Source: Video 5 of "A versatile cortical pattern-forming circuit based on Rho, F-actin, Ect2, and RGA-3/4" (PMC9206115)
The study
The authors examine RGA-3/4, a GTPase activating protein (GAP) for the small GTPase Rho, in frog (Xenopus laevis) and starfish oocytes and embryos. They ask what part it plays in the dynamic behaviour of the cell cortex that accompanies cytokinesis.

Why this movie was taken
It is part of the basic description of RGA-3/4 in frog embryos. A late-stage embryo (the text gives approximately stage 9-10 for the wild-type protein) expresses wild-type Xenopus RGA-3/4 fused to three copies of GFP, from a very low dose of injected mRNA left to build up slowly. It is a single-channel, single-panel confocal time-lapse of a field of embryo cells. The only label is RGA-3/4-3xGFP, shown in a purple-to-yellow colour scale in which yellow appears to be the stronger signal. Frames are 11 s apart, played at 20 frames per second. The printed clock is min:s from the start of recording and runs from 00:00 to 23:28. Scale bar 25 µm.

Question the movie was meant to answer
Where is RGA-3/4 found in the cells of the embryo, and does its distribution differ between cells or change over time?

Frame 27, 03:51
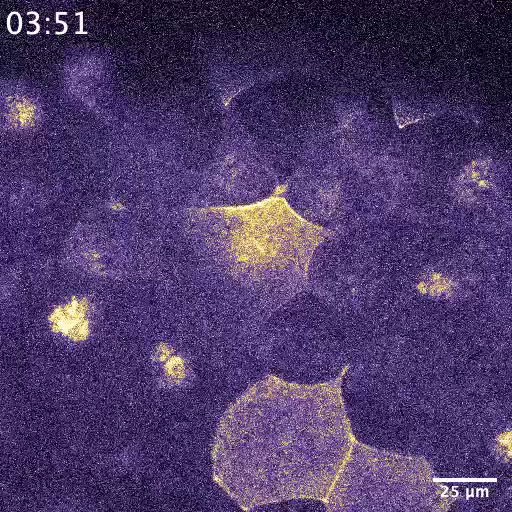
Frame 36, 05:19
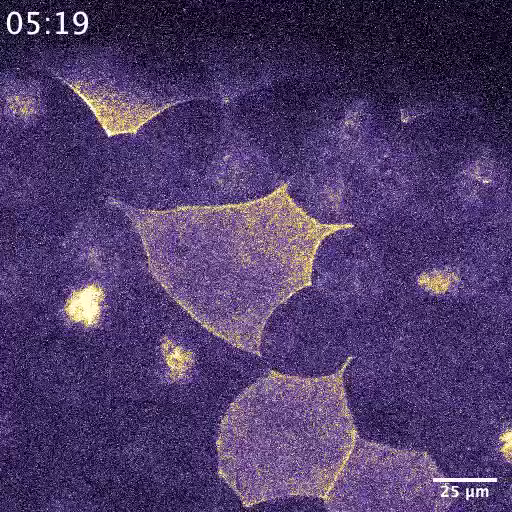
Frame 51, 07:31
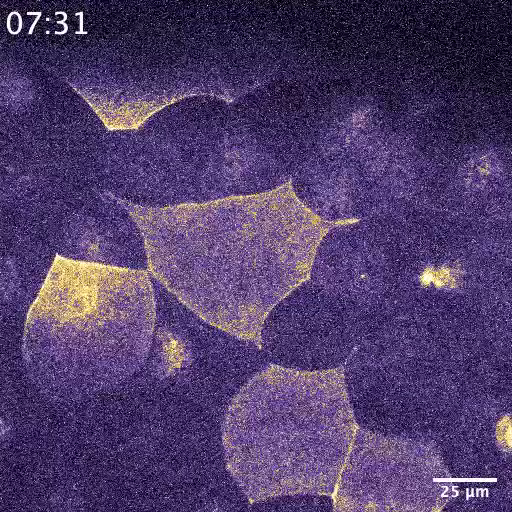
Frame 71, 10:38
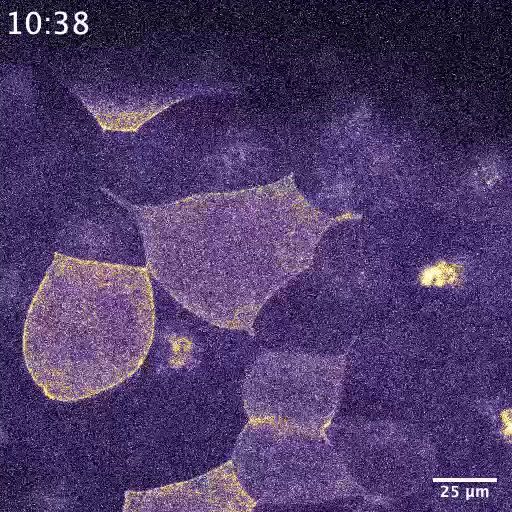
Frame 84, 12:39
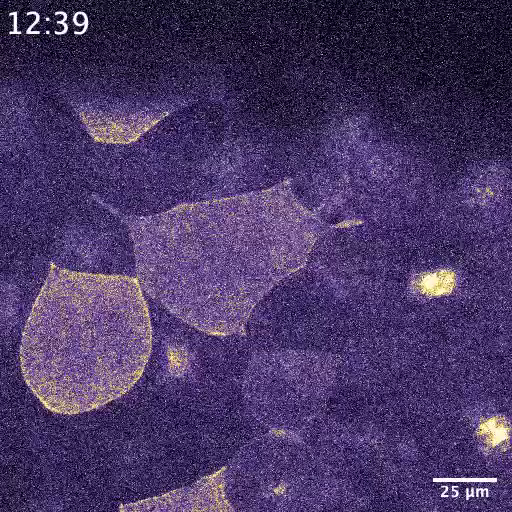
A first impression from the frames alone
Single cells move RGA-3/4 from a nucleus-like store to the whole cortex, then to the furrow. Seen: in each cell a compact body holds the GAP while the borders stay dark. The body bursts, the cytoplasm fills within about two minutes, every border lights, and minutes later an equatorial band forms as outer borders dim. Inference: nuclear storage keeps this Rho GAP away from the cortex until the envelope opens, so mitotic entry would deliver a Rho inhibitor to the whole cortex before the equator is specified. The background does not predict that order.

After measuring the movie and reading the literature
Rho off-switch leaves nucleus, coats cortex, then furrow
In two frog embryo cells followed from start to finish, a protein that switches off Rho sits in a nucleus-like body until division starts, spills out and lines the cell edge within about two minutes, and roughly ten minutes later gathers in the belt where the cell pinches; the source paper already says this.

The mechanism half of this finding is untested: the movie carries no DNA, envelope or Rho marker, no import mutant and no endogenous stain, and the movies I opened cannot supply them.

What is seen is clear in 2 of 2 cells named. Tagged wild-type RGA-3/4, which turns Rho off, sits in a mottled body 17-18 µm wide while the clean stretches of border show no peak. At 03:29 in the central cell and 07:09 in the left cell the body leaks. It loses about half its brightness in some 100 s while the cytoplasm fills. The border then gains a peak above the cytoplasm beside it. Near borders light before far ones: rank correlation with distance is 0.97 in the left cell and 0.75 in the central cell, where one of 12 sectors did not rise. Sustained equatorial bands follow 9.9 and 9.5 min after release, and the cells pinch and dim.

Across the movie there are seven abrupt fills. Four have a bright body beforehand. Only two were followed to a measured band; a third shows an unconfirmed patch about 10 min later, and a fourth, cut by the frame edge, shows none in 10.6 min.

Flat background, low saturation and removal of every-sixth-frame duplicates exclude simple display artefacts.

Video 6 repeats only whole cortex to band. Video 7, GAP-dead and more highly expressed in younger cells, shows the band but no release, and its border stays visible almost throughout. So a dark interphase border should be claimed only for the wild-type construct in this movie.

The best explanation is nuclear storage with release at envelope breakdown. The authors mark the bodies as nuclei in stills of this recording, and their text gives the same order for frog and starfish. That the whole cortex is loaded before the band is seen; that this inhibits Rho there is inference, compatible with starfish Fig. 1 B, where the GAP is cortical near metaphase while Rho is not.

The core is therefore in the source paper. The wider logic is also published: Ect2 leaves HeLa nuclei before rounding, and a fly Rho GAP/GEF pair leaves nuclei as cortical waves begin. What remains is unplotted timing and a near-to-far delay in two cells, most simply spreading from an off-centre nucleus. This is a sound but ordinary observation, of low interest.

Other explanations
1) Bodies are not nuclei but other organelles or aggregates: for, mottled and unmarked; against, 17-18 µm size, contents lost at mitotic entry in 2 of 2, the authors' asterisks. About 2%. Test needed: DNA or envelope marker; cannot be run here.
2) Cells or nuclei enter the focal plane: against, flat background and outward filling while the body fades in place, 2 of 2. About 1% for those two; higher for the 3 of 7 events without a clear prior body. Shape or focus change may explain part of the later dimming.
3) Border signal is only cytoplasm seen edge-on: against, the peak exceeds adjacent cytoplasm by about 18-30 display units. About 3%; membrane folding could add brightness.
4) Export shortly before envelope breakdown, as for Ect2 in HeLa: for, no envelope marker here; against, onset within one or two frames. About 10%.
5) Tag or expression level sets the location: for, no endogenous stain, and GAP-dead Video 7 lacks a dark border; against, very low mRNA dose and the authors' report for both constructs. About 10-15% that the endogenous protein differs materially.

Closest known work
Nearest: PMC9206115 (the source, opened in part): same construct, cells, movie and order; left over are only timings in 2 cells.
PMC3763371 (opened in part): Ect2, the opposing Rho activator, leaves HeLa nuclei about 6 min before envelope breakdown; same storage logic, different protein and exit route.
PMC10659369 (opened in part): fly Ect2/Pebble and RhoGAP15B move from nurse-cell nucleus to cortex at wave onset and the authors liken this to mitosis; different GAP, non-dividing cells.
PMC10918254 (opened in part): restates Ect2 and RGA-3/4 at the frog equator.
PMC10570125 (opened in part): ARHGAP11A in mitotic spindle orientation; no nuclear release in the passages read.
PMC4552957 (search result only): RGA-3/4 as a conventional Rho GAP in C. elegans.
Left as new: release-to-band interval and near-to-far border order, both n = 2.

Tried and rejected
First masks merged neighbours, discarded. Second masks included neighbour fragments, and in the left cell the nearest rim quartile rose later (44 s) than the next (33 s), against the near-to-far order; re-measured with cleaner masks and 30-degree sectors, where the order held, with one central-cell sector not rising. A band in the top-left cell was sought: a patch is visible by eye, but the fixed box did not confirm it. A band in the far-left cell was sought and not seen. Video 7 was measured for a dark interphase border and did not show one. Video 6 was searched for release; already filled at start. Seven literature searches on this topic plus one on RGA-3/4 waves found no closer independent report; openly licensed papers only.

